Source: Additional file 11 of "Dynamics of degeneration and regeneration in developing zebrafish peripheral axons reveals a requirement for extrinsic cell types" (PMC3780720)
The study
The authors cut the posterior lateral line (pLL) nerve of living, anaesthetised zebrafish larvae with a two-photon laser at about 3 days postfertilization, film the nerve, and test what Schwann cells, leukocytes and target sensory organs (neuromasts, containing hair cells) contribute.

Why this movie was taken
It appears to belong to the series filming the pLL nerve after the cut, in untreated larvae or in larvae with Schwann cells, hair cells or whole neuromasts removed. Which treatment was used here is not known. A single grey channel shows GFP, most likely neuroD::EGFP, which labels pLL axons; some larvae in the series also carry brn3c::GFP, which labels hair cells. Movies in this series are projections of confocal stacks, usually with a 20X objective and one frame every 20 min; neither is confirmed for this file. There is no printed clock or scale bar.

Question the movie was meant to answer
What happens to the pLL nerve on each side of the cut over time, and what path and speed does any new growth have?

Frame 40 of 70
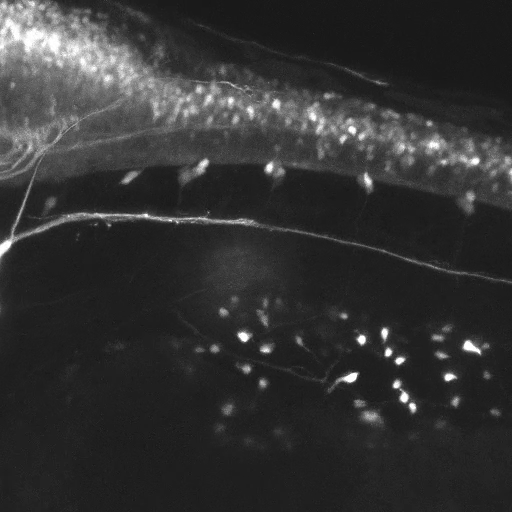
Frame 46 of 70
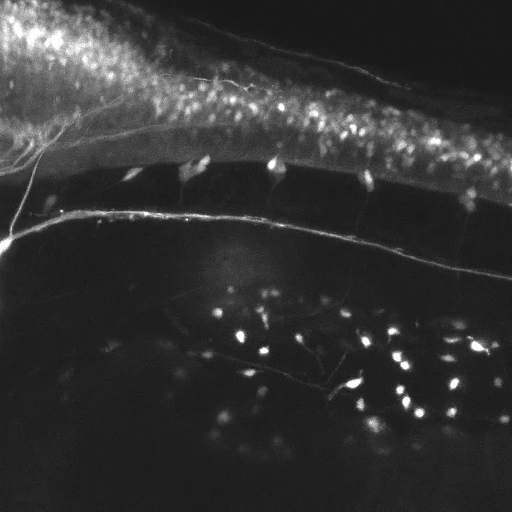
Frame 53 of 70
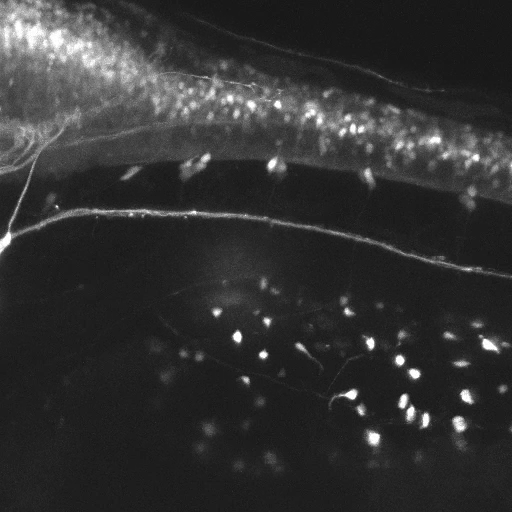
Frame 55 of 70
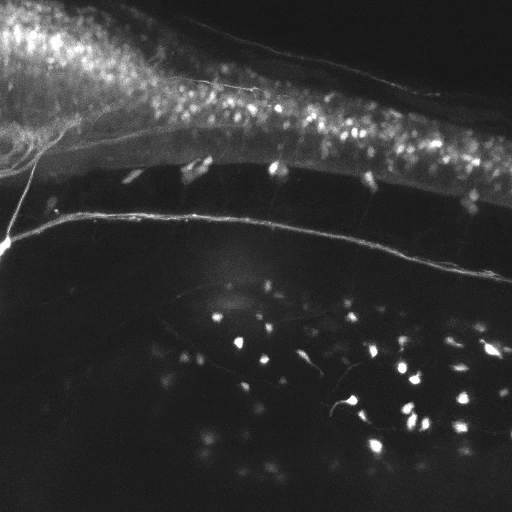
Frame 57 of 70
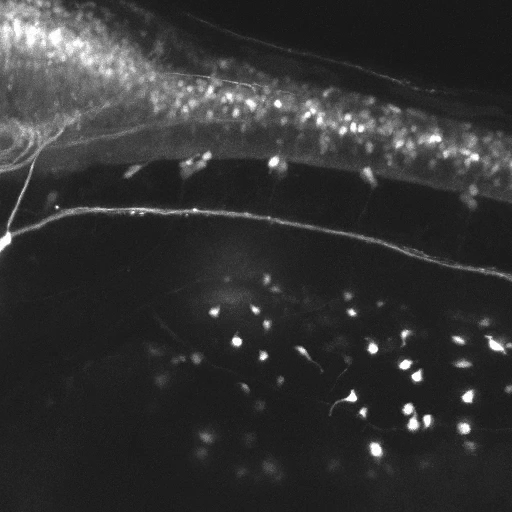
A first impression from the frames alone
A presumed vagal branch grows from one endocrine-like cell to the next during the film. Seen: a faint neurite reaches the tip of the process-bearing cell by about frames 34-40. A new branch then rises dorsally from near that point (frames 40-46), bends tailward by about frame 48 and ends beside another bright cell by about frame 50. It dims near frame 57, and an arch on a similar course is seen again in frames 62-70. Known: neurod-type reporters label enteroendocrine cells and cranial sensory neurons, and vagal contact with such cells is described in vertebrates. Inference: this may be live step-by-step innervation of gut sensory cells, with a branch emerging at an existing contact site. A neurite extended by an enteric neuron, or by the gut cell itself, is also possible, and contact is not resolved in a projection.

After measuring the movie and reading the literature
A nerve side-branch grows between fish gut cells
In one living zebrafish larva, one thin nerve-like fibre along the gut appears to sprout one side-branch beside a hormone-type gut cell, and in the flattened image that branch later reaches the outline of another such cell.

This is one event in one larva. The tests that would show a vagal fibre contacting gut cells (z-stack, second reporter, vagal cut) cannot be run on this single-colour projection.

While the lateral line nerve regrows, a separate thin GFP-positive fibre runs along the gut among bright dispersed cells, probably enteroendocrine because neurod reporters label such cells, described in adult gut. In frames 28-35 the fibre reaches the process of one elongated cell. A stub appears at its bend at about frame 36, becomes an oblique branch at 40-42, carries a bead at 44-45, and by 47-49 has turned tailward to the outline of another cell.

The first leg is more than noise. Its base score rises from zero or below at 26-34 to 5.7-8.5 at 40-44, while two clean empty-ground paths remain below 2 up to frame 60. The last leg is weaker. Its score is raised at 50-53, but also at frames 26-27 and 59-61 without a visible branch, because a bright cell enters the path. Arrival at the second cell therefore rests on the eye.

The stack drifts, and the gut shifts abruptly at frame 61. The branch and parent fibre fade together before this, so the fade is likely loss from the imaged volume. Drift explains the first leg poorly, since the parent was bright while only a stub existed, but could explain the sudden last leg. The arch seen later is not confirmed by score.

The first reader's description needs changes: growth starts nearer frame 36; the branch leaves the fibre, not the cell; the fibre appears to continue tailward, so it is probably a passing nerve. A second cell's process points at the same bend at 39-43 and later stands away, which is suggestive only.

The simplest account is ordinary development of extrinsic gut innervation. Vagal axons pass the islet and overlap enteric nerves by 59-65 hpf, with extensions toward the islet by 75 hpf. Enteroendocrine cells have moving filopodia at 3 dpf and neuropod-like processes at 7-9 dpf. Vagal identity is inferred, and an enteric neurite remains a rival. Step-by-step innervation is not shown.

The source text searched does not mention it, and Figure 6 shows gut cells only as background. None of five other movies repeats it, and only S12 could have. A key zebrafish paper could not be opened. I rate it a new case of a known kind, of modest interest.

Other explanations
1. Old branch drifting into the imaged volume: about 15% for the first leg, about 35% for the turned leg. For: the volume drifts and jumps at frame 61; the turned leg appears in one or two frames. Against: the parent fibre is already bright at 34-39 while only a stub is present, and the first leg advances in order. The arch seen by eye after the jump would argue against it, but scores do not confirm that arch.
2. Enteric or other local neurite, about 20-25%. For: enteric neurons differentiate at this stage. Against: no soma seen on the fibre; the parent runs far headward. Not excluded.
3. Process of a gut cell, about 10%. For: at least two cells here have processes, one aimed at the bend; young cells extend and retract filopodia (PMC11112165). Against: the branch joins the parent fibre and is dimmer than the thick cell process.
4. Misrouted lateral line axon, under 3%. Such axons reach the gut region in the AG1478 panel of Fig. 6B; none is seen doing so here.
5. Gut movement sliding a fibre past cells: distorts the path but does not by itself create a shaft.

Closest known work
Nearest opened: PMC6039180 (passages): zebrafish time-lapse of vagal and neural-crest-derived axons reaching pancreatic endocrine cells at 28-100 hpf. Same stage, nerve and live outgrowth; target is the islet. PMC11112165 (passages): live neurod1 imaging of zebrafish enteroendocrine cells; filopodia at 3 dpf, neuropod-like processes at 7-9 dpf, not detected at 3 dpf. Same presumptive cells; passages read show no nerve branch growing to them. PMC3250405 (passages): neurod:EGFP in pancreas and presumptive enteroendocrine cells of adult gut; no dynamics. What is left as new: one filmed side-branch among dispersed gut cells, and, incidentally, GFP-filled cell processes at about 4 dpf, identity presumptive.
Not opened: PMC7997396 (Ye 2021, not in the open collection); Olsson 2008 (cited in PMC6039180). Either may already show these fibres. PMC3935946 and PMC11144134: abstracts only, mammalian.

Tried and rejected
Fixed-path kymographs: gut cells slide across the paths and swamp the values. Null paths A and D overlapped structure and were discarded after seeing them. The corner-to-cell score was dropped as evidence because it is high at 26-27 and 59-61 without a visible branch. The arch score for 62-70 was inconclusive. Retraction at 57 was judged unlikely because the parent fibre fades with it. S12 gave no repeat. No speed is given, since scale and interval are unconfirmed.

